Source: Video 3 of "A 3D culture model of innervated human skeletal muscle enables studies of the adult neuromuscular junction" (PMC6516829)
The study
The authors mix muscle progenitor cells from human biopsies (with about 5% fibroblast-like cells) into a fibrin/Geltrex gel, anchor the gel at both ends of a rubber channel, and let the cells form muscle fibers. They compare these tissues with flat 2D cultures and, in other experiments, add stem cell-derived motor neurons.

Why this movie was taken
It is part of the basic description of 3D muscle tissue, here apparently without motor neurons, after 10–12 days of culture. The muscle cells carry the calcium sensor GCaMP6 under a muscle-specific promoter (green, brighter when calcium rises). Two epifluorescence clips play one after the other; the label at the bottom names the chemical: acetylcholine (10 µM) or L-glutamate (50 µM). The methods give 4X magnification, 12 frames per second, 37°C. No clock or scale bar is visible in the frames seen; playback speed and the exact moment of each addition are not stated.

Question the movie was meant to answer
Does calcium in the muscle fibers change when each chemical is added, and if so, how and where?

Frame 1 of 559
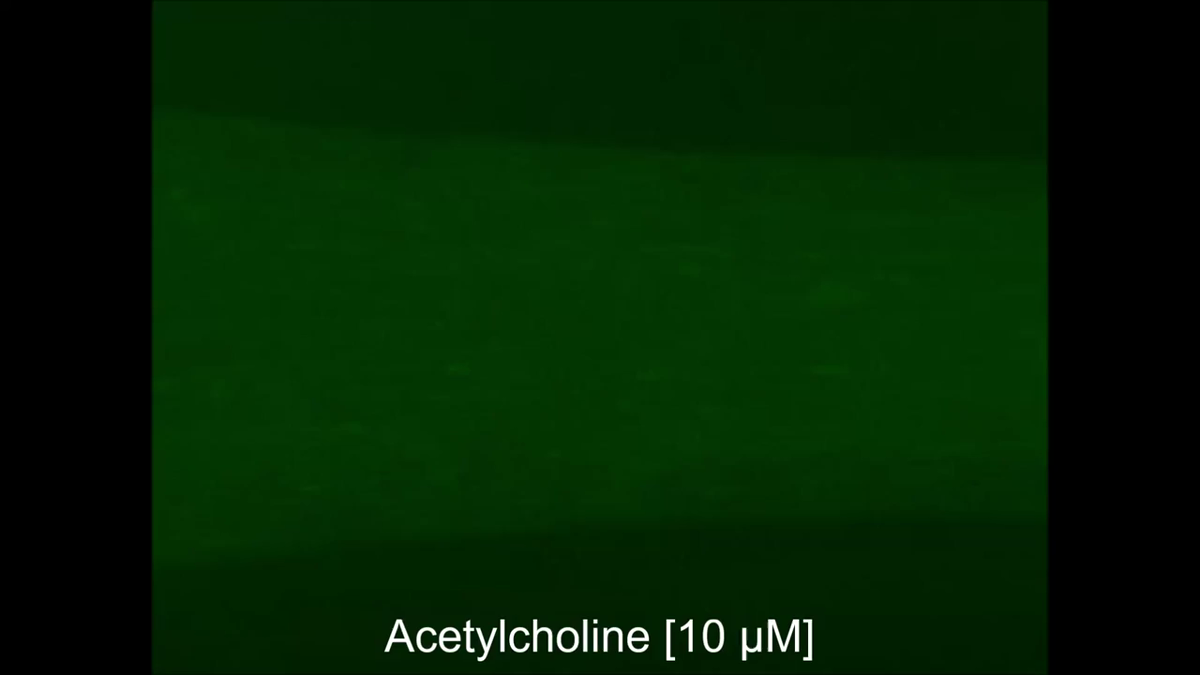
The tissue is a band of human muscle fibers, formed when progenitors fused inside a fibrin/Geltrex gel. Anchored at both ends, the gel develops tension along its length, which probably guides alignment; the faint streaks all run along the band's long axis, as expected for parallel fibers.

In skeletal muscle, acetylcholine opens nicotinic receptors, which are cation channels in the fiber membrane. The resulting depolarization can trigger an action potential, which Cav1.1 voltage sensors in the T-tubules pass to ryanodine receptors, releasing calcium from the sarcoplasmic reticulum to drive contraction. With apparently no motor neurons here, bath-applied acetylcholine tests whether the fibers themselves have this pathway working. Glutamate, which excites motor neurons, serves as the comparison: fibers alone would be expected to respond little, if at all.

The fibers now appear to be at rest. GCaMP6 is dim and nearly even across the band, with no bright fiber or calcium wave, consistent with low cytosolic calcium and a closed store. A few short, slightly brighter patches could be cells with more sensor or a little more calcium; one frame cannot separate these. The label names acetylcholine, but the fibers show no sign yet that it has reached them.

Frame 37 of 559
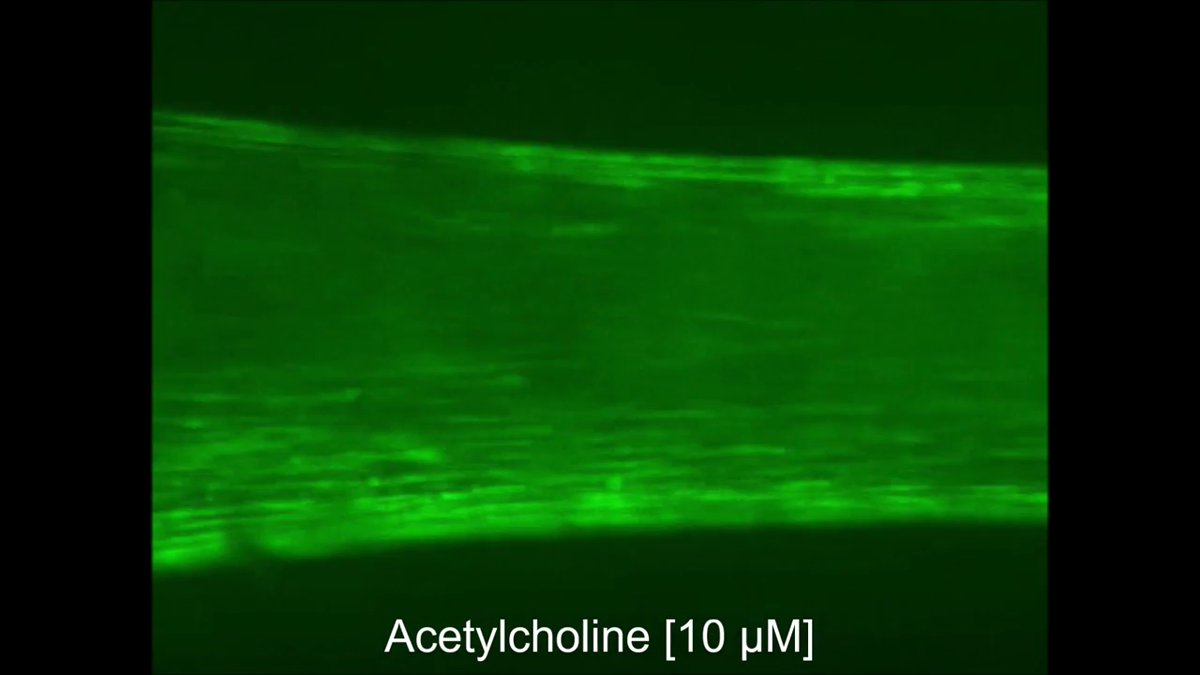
The fibers have now responded to acetylcholine: GCaMP6 rises steeply along many parallel fibers, reporting a surge of cytosolic calcium. They stayed quiet for most of the interval, apart from one or two short patches that flashed and faded near a margin toward the narrower end, probably spontaneous. At frame 30 two tiny cells within the band brightened. One frame later fibers at one margin lit up, and within two more those at the opposite margin, followed by fibers deeper inside. The core has brightened less, partly perhaps from out-of-focus light.

This margin-first order among fibers fits acetylcholine reaching surface fibers first and then diffusing inward, though healthier or more sensor-rich fibers at the edges could contribute; the two early cells may simply sit at an exposed surface. Long stretches of a fiber brighten together, as expected if action potentials spread the signal or if receptors are dispersed over the membrane, as is known in fibers without nerves. The calcium probably comes mainly from the sarcoplasmic reticulum. Mechanical disturbance from adding fluid remains possible.

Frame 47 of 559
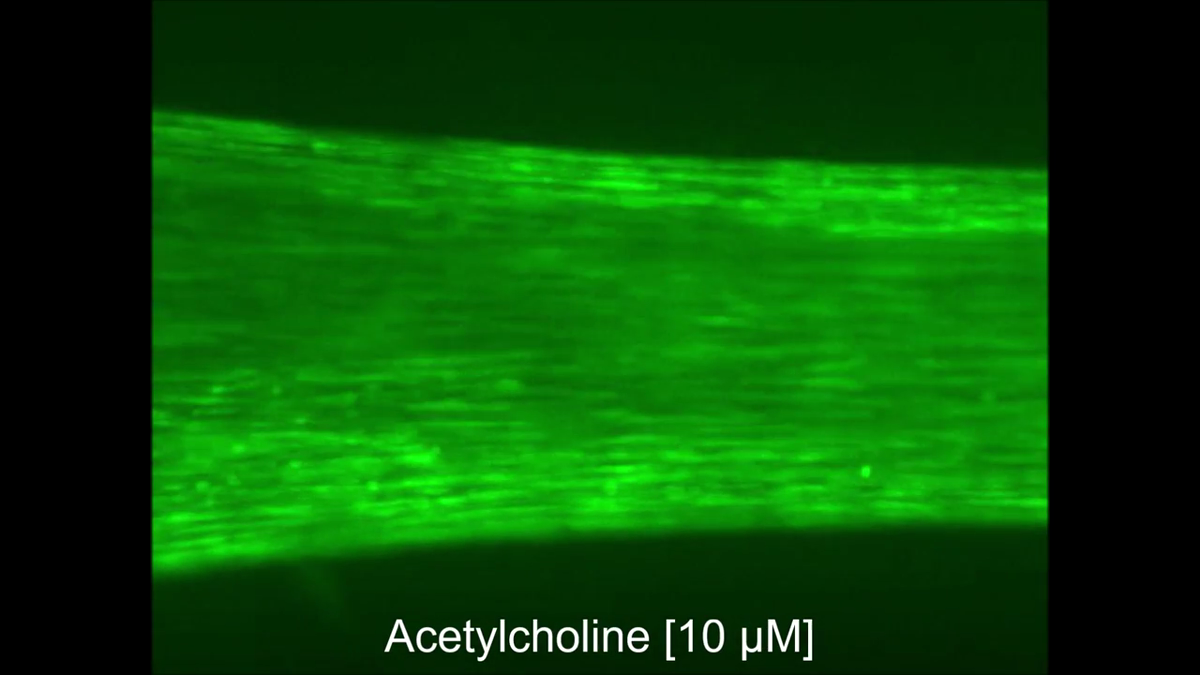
The response has now recruited fibers across the whole width of the band. Calcium keeps climbing in the marginal fibers and rises in their inner neighbours, while the middle, nearly featureless before, brightens gradually and resolves into many parallel streaks. This distinct fiber pattern argues that the middle fibers are raising their own calcium rather than only collecting glow from the margins.

No broad group of fibers has dimmed, so calcium release still outpaces reuptake by SERCA pumps. Lingering acetylcholine and repeated firing could sustain it, though GCaMP6 is too slow to resolve individual action potentials. The band barely moves; its anchored ends would limit shortening even if the fibers are pulling.

My earlier inward-diffusion reading needs caution: epifluorescence overlays depths, so middle fibers may lie near the surface and simply meet acetylcholine later through bath mixing.

Near one margin, a small rounded cell brightens quickly, within about four frames, possibly an unfused muscle cell or a damaged fiber fragment.

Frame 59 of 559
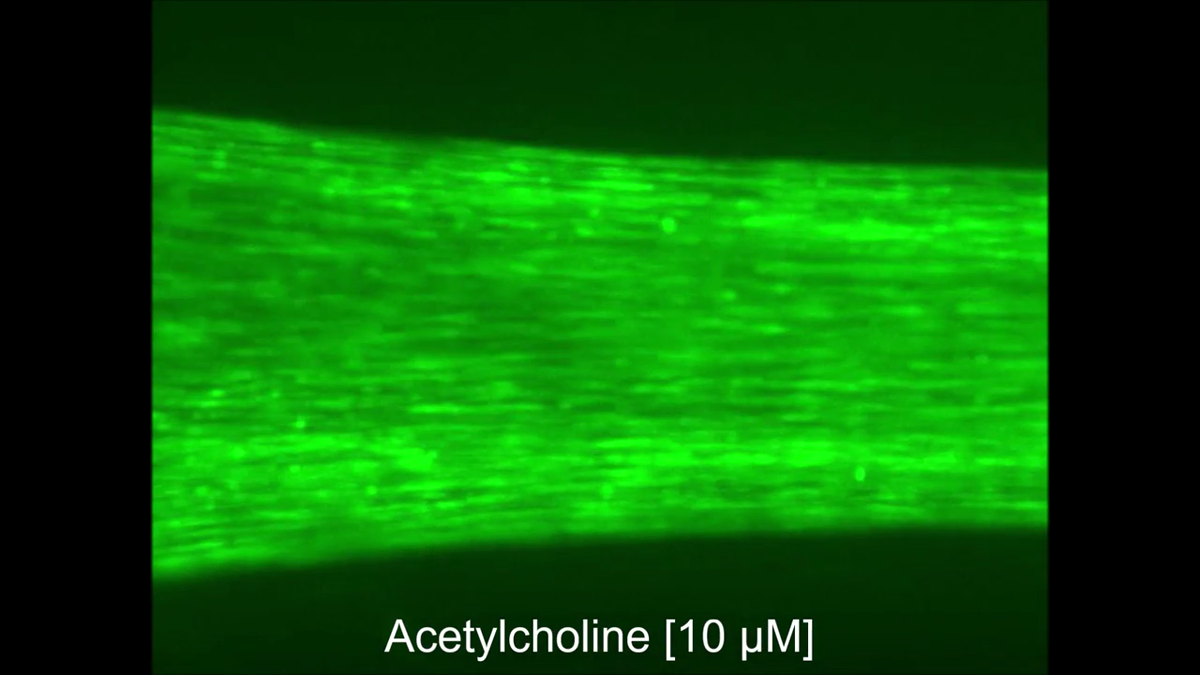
The calcium response is now nearly tissue-wide: the middle fibers have largely caught up with the margins, and GCaMP6 rises across the whole band without a visible wavefront travelling along it. The middle climbs at a fairly steady rate and is still rising at the end. Fibers with separate membranes are thus responding together, as expected when a shared bath agonist opens nicotinic receptors on each of them, rather than excitation passing from fiber to fiber.

The margins add less than the middle, so their calcium or their sensor may be nearing a ceiling; few of their pixels are clipped, so display saturation is not the main reason. No group clearly dims, so there is still no sign of net reuptake or receptor desensitization.

The fibers are also beginning to shorten. Tissue toward the narrower end, including the first rounded cell, moves toward the wider end while the wider end stays almost still, about 1% compression along the fibers, and the band thickens by a similar fraction. Drift or fluid flow alone would not do both. A second rounded cell lights up beside the other margin, perhaps another unfused muscle cell.

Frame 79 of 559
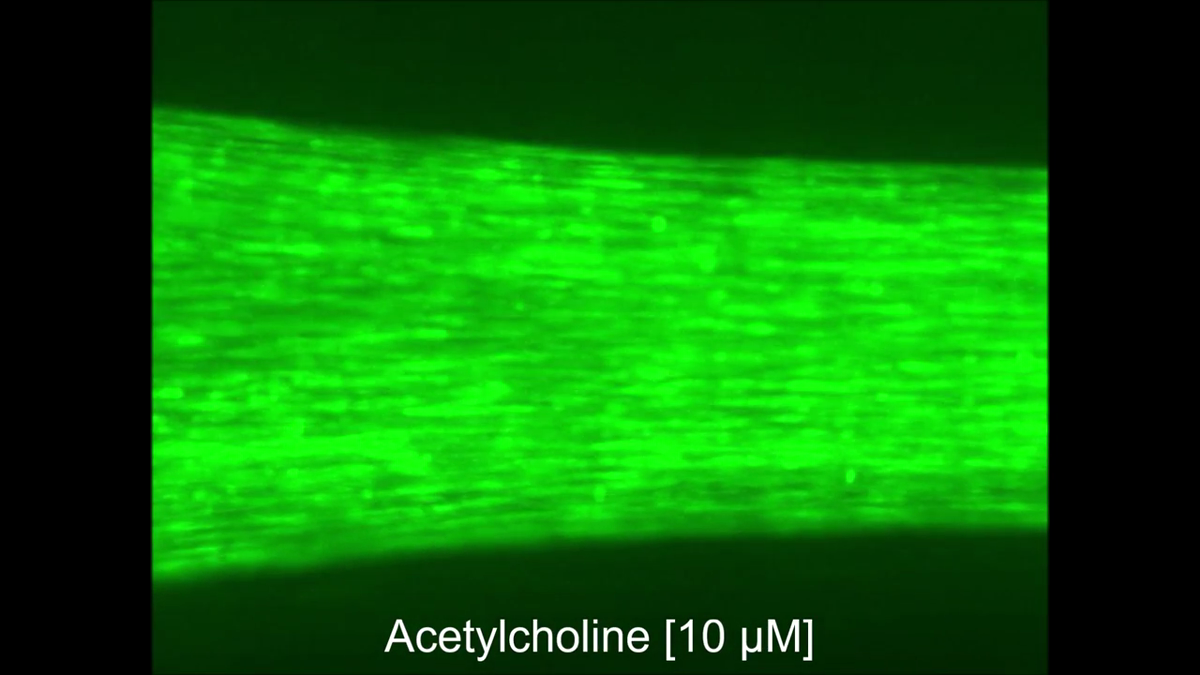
The fibers are contracting as their calcium climbs. Rounded cells at both margins creep steadily toward the wider end of the band, while landmarks nearer that end barely move, so the tissue in between is compressed lengthwise by a further 1% or so. The band thickens by about the same fraction, as expected of muscle that shortens at nearly constant volume; uniform drift or a focus change would not narrow one dimension while widening the other. Shortening is only slight, as expected when anchored ends hold fibers nearly isometric: calcium binding troponin would let myosin pull, producing mostly tension.

GCaMP6 rises gradually, most clearly in middle fibers, while the marginal fibers have almost stopped rising. Middle fibers toward the narrower end now exceed the margins, while those toward the wider end brighten but lag. Different acetylcholine exposure or different numbers of responsive fibers in the light path could explain this. There is still no broad decline, suggesting calcium release keeps up with SERCA uptake, perhaps through repeated firing or sustained depolarization. The brightest fibers are starting to saturate the image, so a plateau there would not prove that their calcium has peaked.

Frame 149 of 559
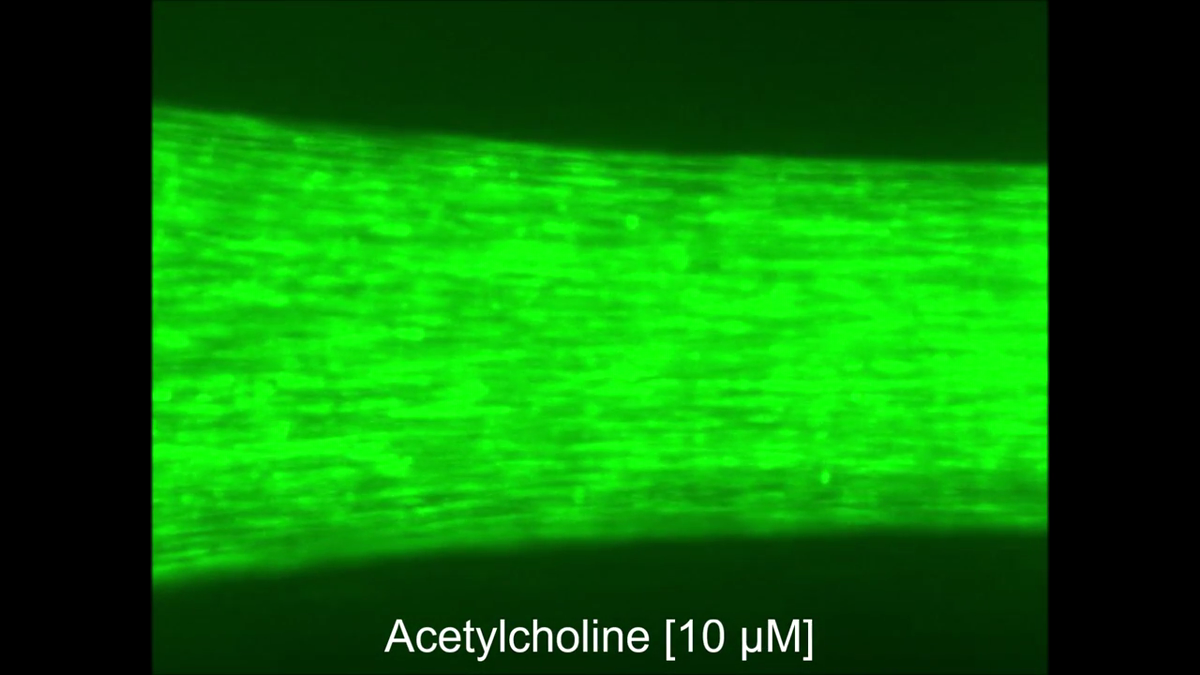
The calcium response reaches its crest and begins a slight decline. The marginal fibers, which responded first, also crest first, at about frame 88; the middle fibers level off at about frame 100, hold for some 30 frames, then ease as darker gaps reappear between them. By the end the loss is only a few percent of the rise. SERCA uptake may now be slightly outpacing release, with receptor desensitization, sodium-channel inactivation or partial store depletion as possible causes. Bleaching could contribute, and saturation, which covers nearly half of the core toward the narrower end at the crest, hides the true peak there. Calcium remains far above rest, as might be expected if acetylcholine stays in the bath.

The fibers continue to shorten slowly, by about another 2% of their length in view. Both rounded cells move steadily toward the wider end, even after GCaMP6 levels off, so sustained calcium is probably still supporting myosin pulling. Landmarks nearer that end now move too, though less. The tissue therefore both shortens locally and slides as a whole, perhaps because fibers beyond view pull harder or an anchor yields. No twitching is visible, suggesting a fused, contracture-like response.

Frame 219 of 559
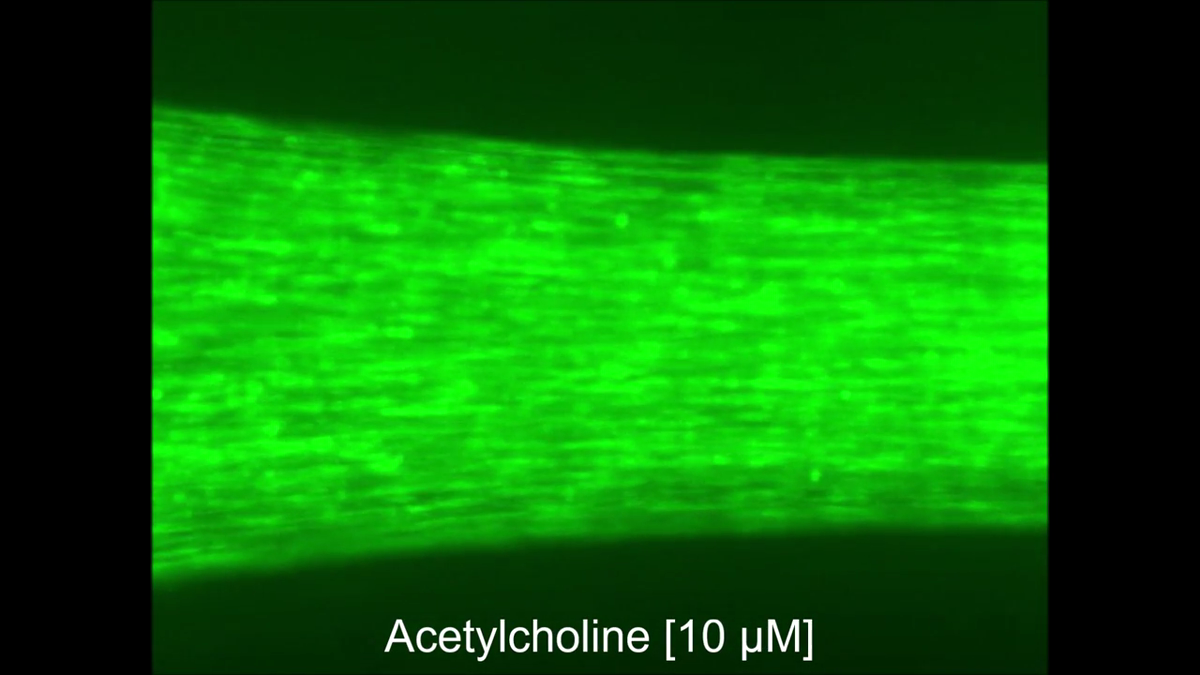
The fibers are now clearing calcium faster than they release it, but only slowly. GCaMP6 fades gradually across the whole band: dark gaps widen between middle fibers, and the marginal fibers, first to respond and first to crest, lose most, while the core toward the narrower end stays brightest, partly because it is still saturated. With no abrupt shutoff or dimming front, this fits SERCA uptake gaining as nicotinic receptors desensitize or sodium channels inactivate across many fibers, the earliest-exposed fibers perhaps being furthest along; store depletion could contribute. About nine-tenths of the rise persists in most fibers, so release or entry probably continues. Bleaching may exaggerate the decline.

The tissue has not relaxed, but it has stopped shortening in view. Rounded cells and landmarks near the wider end now move toward that end by almost the same small amount, so the tissue slides nearly as a unit. The shortening already gained is held, consistent with remaining calcium keeping myosin active, while pulling beyond the view or slow yielding of the gel or anchors could move the whole piece.

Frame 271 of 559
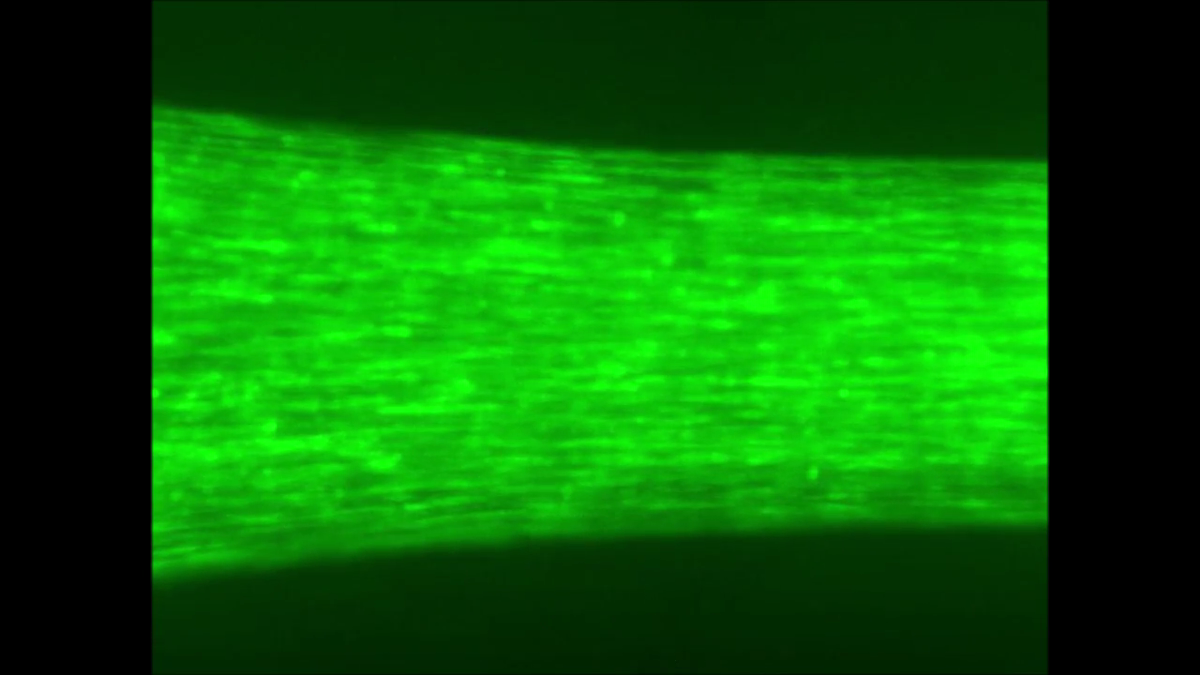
The fibers keep lowering their calcium at the same slow, even pace, and the decline now reaches the core toward the narrower end, where the solid bright patch breaks into separate streaks. That area was probably saturated before, which would have hidden its earlier fall. No fiber group shuts off or fires anew, so SERCA uptake is probably only slightly ahead of continuing release or entry, while receptors desensitize or fibers stay partly depolarized. Bleaching could still account for some of the loss.

GCaMP6 nevertheless remains far brighter than at rest, so this is a sustained response rather than a brief transient. The acetylcholine label has disappeared, but nothing shows that the drug was washed out.

Mechanical change has nearly stopped. The rounded cells edge only slightly farther toward the wider end, and both margins shift sideways together by a similar small amount, which looks more like drift than shortening. The tissue does not spring back, so residual force or lasting gel deformation probably holds its position.

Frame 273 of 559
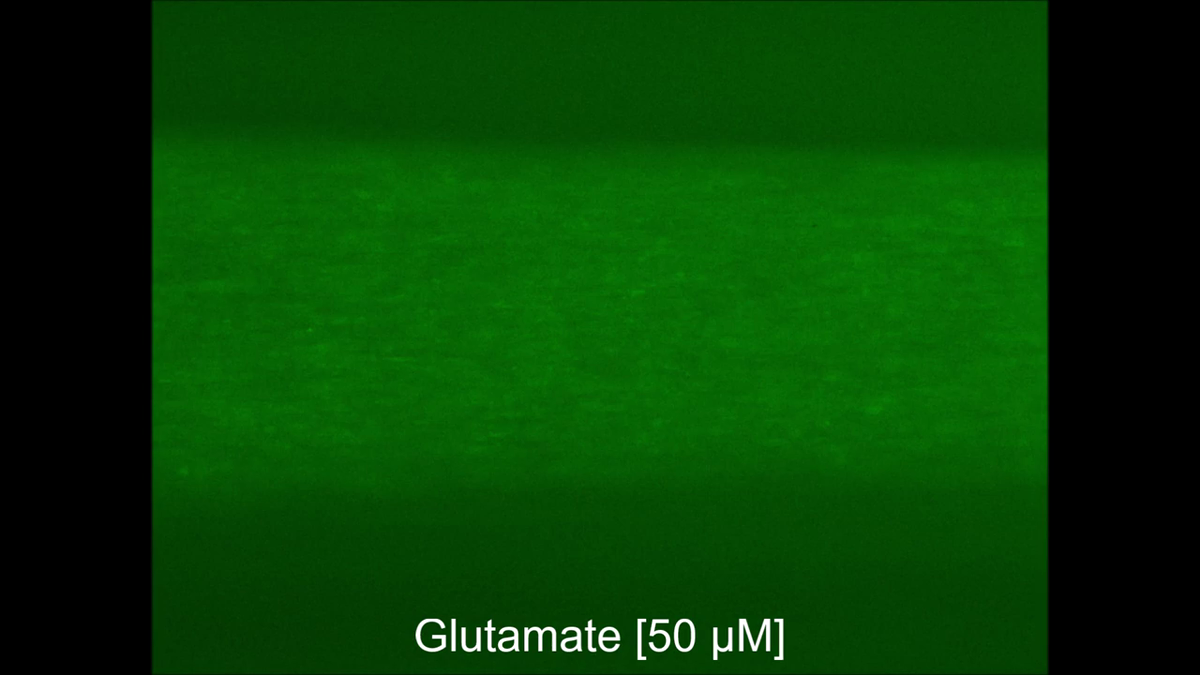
The second clip begins here, with fibers at rest: GCaMP6 is dim across the band, with only faint streaks and small patches, as expected for low cytosolic calcium and filled stores. The sudden drop from the acetylcholine response is a cut between recordings, not calcium reuptake. The band has a different outline and no familiar landmarks, so this is either another tissue or another region. The brighter surroundings suggest different exposure or display scaling, so the glutamate response should be judged against this clip's own baseline.

Glutamate excites motor neurons, which would then release acetylcholine onto the fibers. Without them, that relay is missing, and vertebrate muscle fibers are not normally excited to contract by glutamate, although low levels of glutamate receptors have been reported in muscle. This clip therefore also helps control for fluid addition. No fiber shows a clear calcium rise yet, but glutamate may not have arrived, so this is not yet evidence of unresponsiveness.

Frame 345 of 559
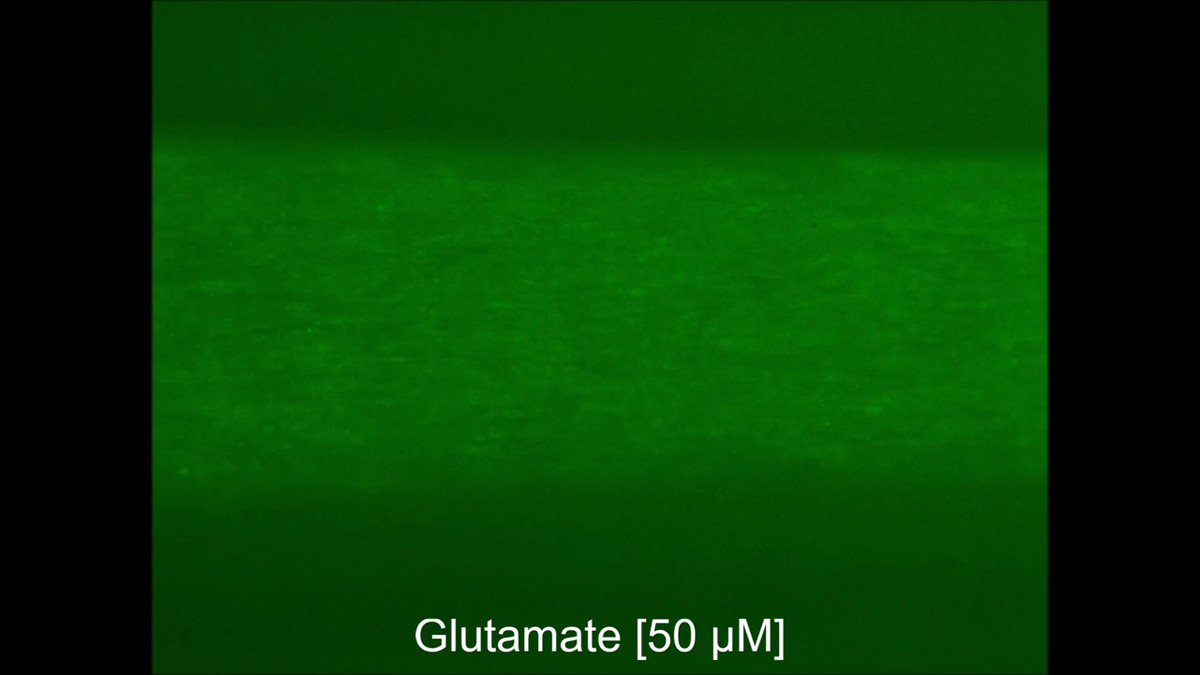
The fibers stay at rest: no group raises its calcium, and GCaMP6 remains dim across the full width of the band. In the first clip, acetylcholine had lit many fibers within about 37 frames; here roughly twice as many pass with no margin-first or tissue-wide surge. This fits fibers that lack a glutamate-driven route to depolarization, but the moment of addition is unknown, so glutamate may still be on its way.

A few cells are active on their own. One small cell near a margin is bright at the start of the clip, dims, lights again at about frame 302, dims, and lights once more at about frame 341 in the same place, so it is probably cycling calcium from its store. Elsewhere short stretches brighten once and fade without spreading to neighbours; the clearest, near the opposite margin, rises within about 10 frames near frame 330 and decays more slowly, as a release followed by SERCA uptake would. Many other flickers are close to image noise.

Fixed spots do not move, so the fibers show no detectable shortening, in line with calcium too low to engage troponin.

